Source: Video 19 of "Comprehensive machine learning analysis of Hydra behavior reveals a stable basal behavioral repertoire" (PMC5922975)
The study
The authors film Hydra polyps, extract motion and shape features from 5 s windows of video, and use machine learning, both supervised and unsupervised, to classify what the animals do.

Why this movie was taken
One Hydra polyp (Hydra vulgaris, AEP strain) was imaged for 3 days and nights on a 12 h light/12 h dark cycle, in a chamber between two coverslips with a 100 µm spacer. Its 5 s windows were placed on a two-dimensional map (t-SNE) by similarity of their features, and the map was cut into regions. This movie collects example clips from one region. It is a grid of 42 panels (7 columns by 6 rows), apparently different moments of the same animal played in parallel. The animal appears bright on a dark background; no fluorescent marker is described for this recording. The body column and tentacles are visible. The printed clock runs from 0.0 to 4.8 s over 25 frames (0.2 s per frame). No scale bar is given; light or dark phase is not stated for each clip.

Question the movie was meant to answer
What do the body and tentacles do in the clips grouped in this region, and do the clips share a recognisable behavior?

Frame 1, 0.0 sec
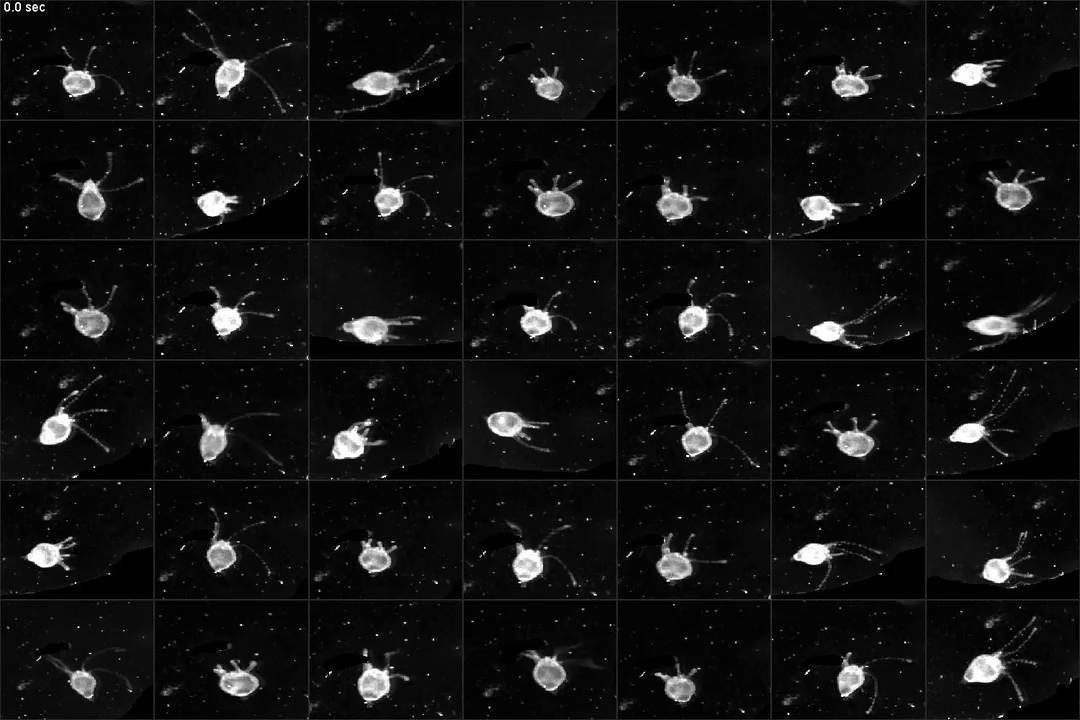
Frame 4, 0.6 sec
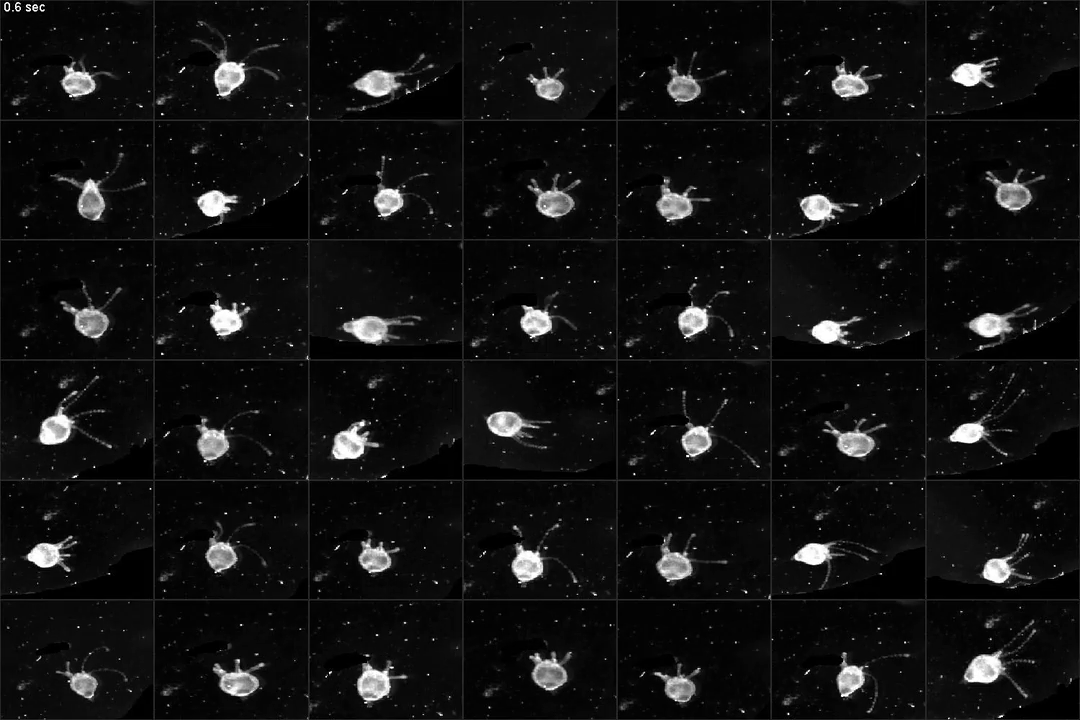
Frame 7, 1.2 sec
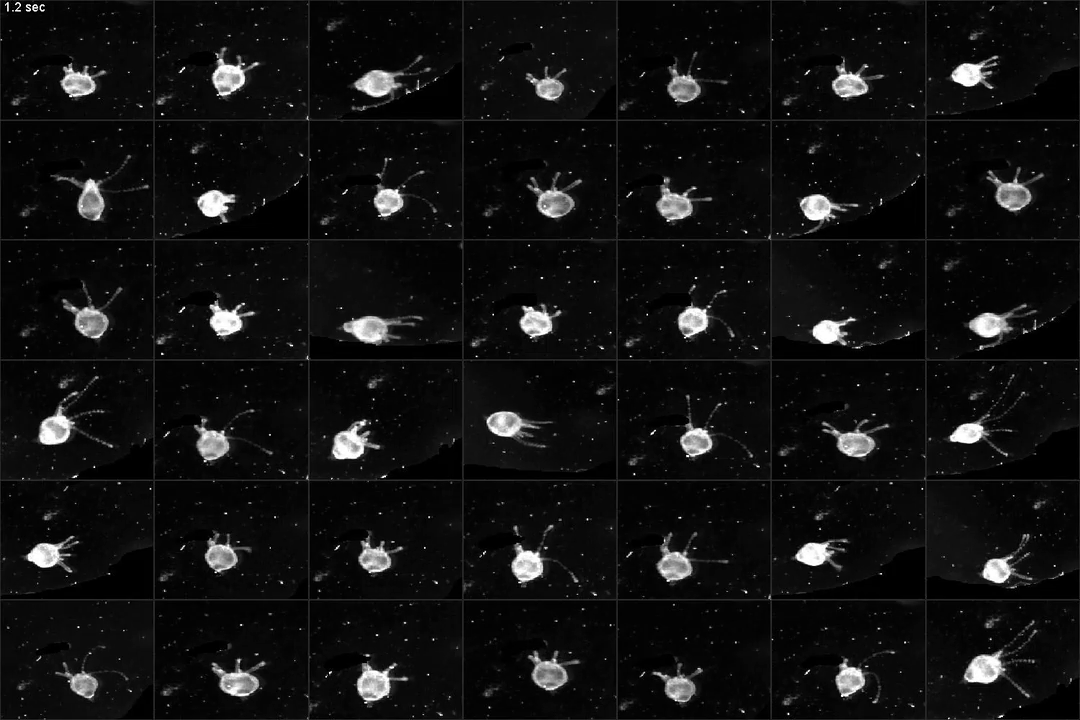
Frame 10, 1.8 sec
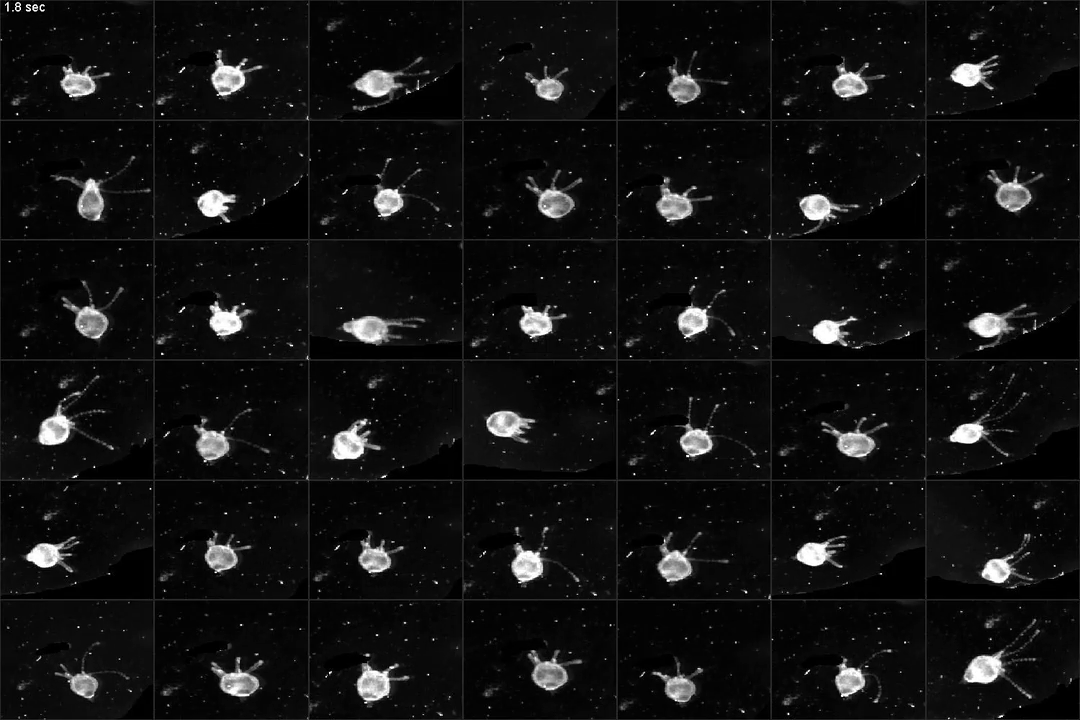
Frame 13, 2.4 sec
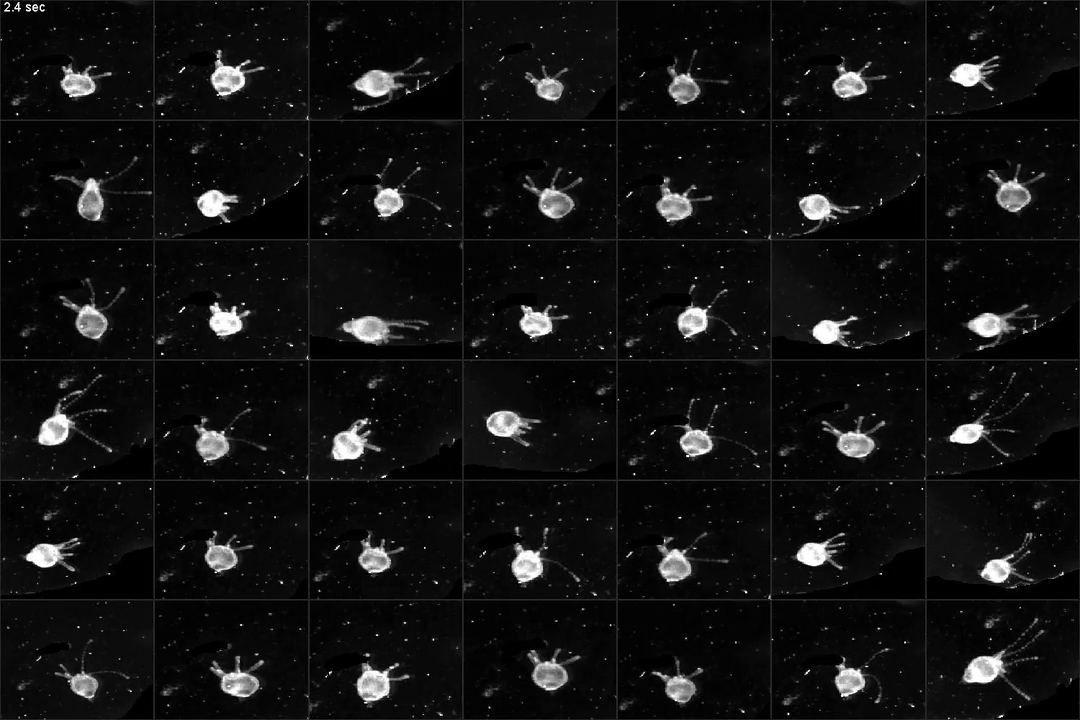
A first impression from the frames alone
Contracted columns show a transverse bright line across the gut, which seems to appear with the stroke. In several squat polyps a bright line crosses the body at right angles to its axis, with darker areas on either side. In the polyp that contracts at 3.8 to 4.2 s, the column goes from a rounded body with a less organised interior to an oval with this transverse banding. This may be a circumferential fold of the body wall or endoderm, formed when the column shortens faster than the sheet can thicken. Such a fold could briefly divide the gut fluid and store slack tissue for re-extension. The notes treat the column as a smoothly bulging tube and do not explain this structure. Resolution is low, so an edge of the flattened body seen through itself is a real alternative.

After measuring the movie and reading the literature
Hydra's gut line is there before the stroke
The bright line across squat Hydra is real in the pictures, but in 12 of 15 clips that shorten it is already there before the stroke, and it most likely marks where the bright gut region overlaps the dimmer stalk above the foot rather than a fold made by that stroke.

When a Hydra shortens, its gut region swells into a ball above a narrow stalk and foot. The first reader saw a bright line across that ball and suggested that the wall buckles into a ring-shaped fold during the stroke, perhaps dividing the gut. Two tests matter most: an optical section, which this movie cannot give, and the state before the first contraction, which could not be measured cleanly because extended animals are hooked or clipped.

The line is really in the pictures. In row 1 column 1 and row 2 column 3 it stands 82 to 98 grey levels above a dark pocket near the foot, against frame-to-frame variation of about 4. Row 3 column 2 is a poor example because much of it is clipped.

The link to the stroke fails in most clips. Fifteen of 42 panels, all of one animal, shorten by at least 3 pixels. The line is present beforehand in 12 of 15 and afterwards in 13; one panel, row 6 column 4, gains it. Contrast with the pocket rises in 5, falls in 4 and hardly changes in 6. In the named polyp, row 2 column 3, the line is there 3.8 s before the stroke, and contrast goes from 96 to 84 across it. The five rises, and a transient rise in row 1 column 2, count against my reading: shortening may sometimes sharpen the line.

Row 1 column 2 suggests where the line comes from. A dim-centred stalk lies below a bright edge at frame 1; as the body shortens, the edge moves footward from 16 to 10 or 11 pixels and the stalk flattens into the pocket. In seven hand-picked panels of Videos 18 and 20, a dim stalk is present before contraction, at 0.52 to 0.71 of body brightness. That measures a dim base, not the line; I followed continuity by eye. Videos 12 and 13 are too saturated to use.

I infer, at about 65%, that the line is the lower edge of the bright gut region seen against, or overlapping, the stalk. The recording is a projection, and Figure 1 shows dimmer stalks. Because Video 19 starts with contracted animals, a crease formed earlier in the burst, or standing at the gut-stalk junction, remains possible. Fluid separation is untested.

The source passages and figures examined, including Figure 5 for this experiment, do not show the line. The nearest paper, PMC10396340, describes shortening toward a motionless foot, with no fold in the passages read. I score the finding low.

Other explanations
(a) Fold created by each stroke, as proposed: about 4%. For: r6c4, and contrast gains in 5 of 15. Against: present beforehand in 12 of 15, including the named r2c3. (b) Fold or crease formed at the first contraction of a burst, or standing at the gut-stalk junction, that persists: about 12%. For: Video 19 clips start already contracted, so a pre-existing band does not exclude it. Against: the dim stalk exists in extended animals before contraction, and the r1c2 edge is continuous with a stalk boundary. Not tested by sections. (c) Food, debris or thickened endoderm on the gut floor: about 10%. For: bright interior patches in r4c4 and r6c7. Against: the edge keeps to the gut-stalk level as height changes. (d) Clipping, compression or contrast adjustment alone: about 8%. For: r3c2 clipped; Methods state contrast adjustment. Against: r1c1 and r2c3 have only about 3-8% clipped pixels and the band exceeds temporal noise.

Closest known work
Nearest opened: PMC10396340 (passages). Spontaneous Hydra contractions shorten the column to 20% or less while the foot region stays motionless. Same: shortening toward a fixed foot. Differs: no internal line, fold or gut division in the passages returned. Left as new: only the description of a basal line in contracted animals, which I attribute to ordinary anatomy. PMC7452734 (passages): coverslip-mounted Hydra, two epithelia around a gastrovascular cavity, whole-musculature activation; no fold in the passages returned. PMC3882753 (passages): peduncle nerve cells coordinate contraction; no shape description of the contracted gut found. PMC5576072 (abstract only): tissue bending in buds, not contraction. Eight searches, of titles and abstracts only, gave no paper on a contraction-formed transverse fold in Hydra.

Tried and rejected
Peak detection along the axis in 42 panels: not specific. Basal-minimum tracking in the squattest late frames: jumps to gut shadow. First kymographs with a foot column recomputed per frame: false steps in r1c2 frames 11-12, r5c2, r6c3; replaced by a fixed column and then a fixed axis. Even the fixed axis gives poor values where the foot estimate is off, for example r3c4 (50 to 0) against a band still visible, but r3c4 is below the 3 px shortening limit and not in the count. Videos 12 and 13 as extended controls: saturated. Clipping as sole cause: rejected for r1c1 and r2c3.

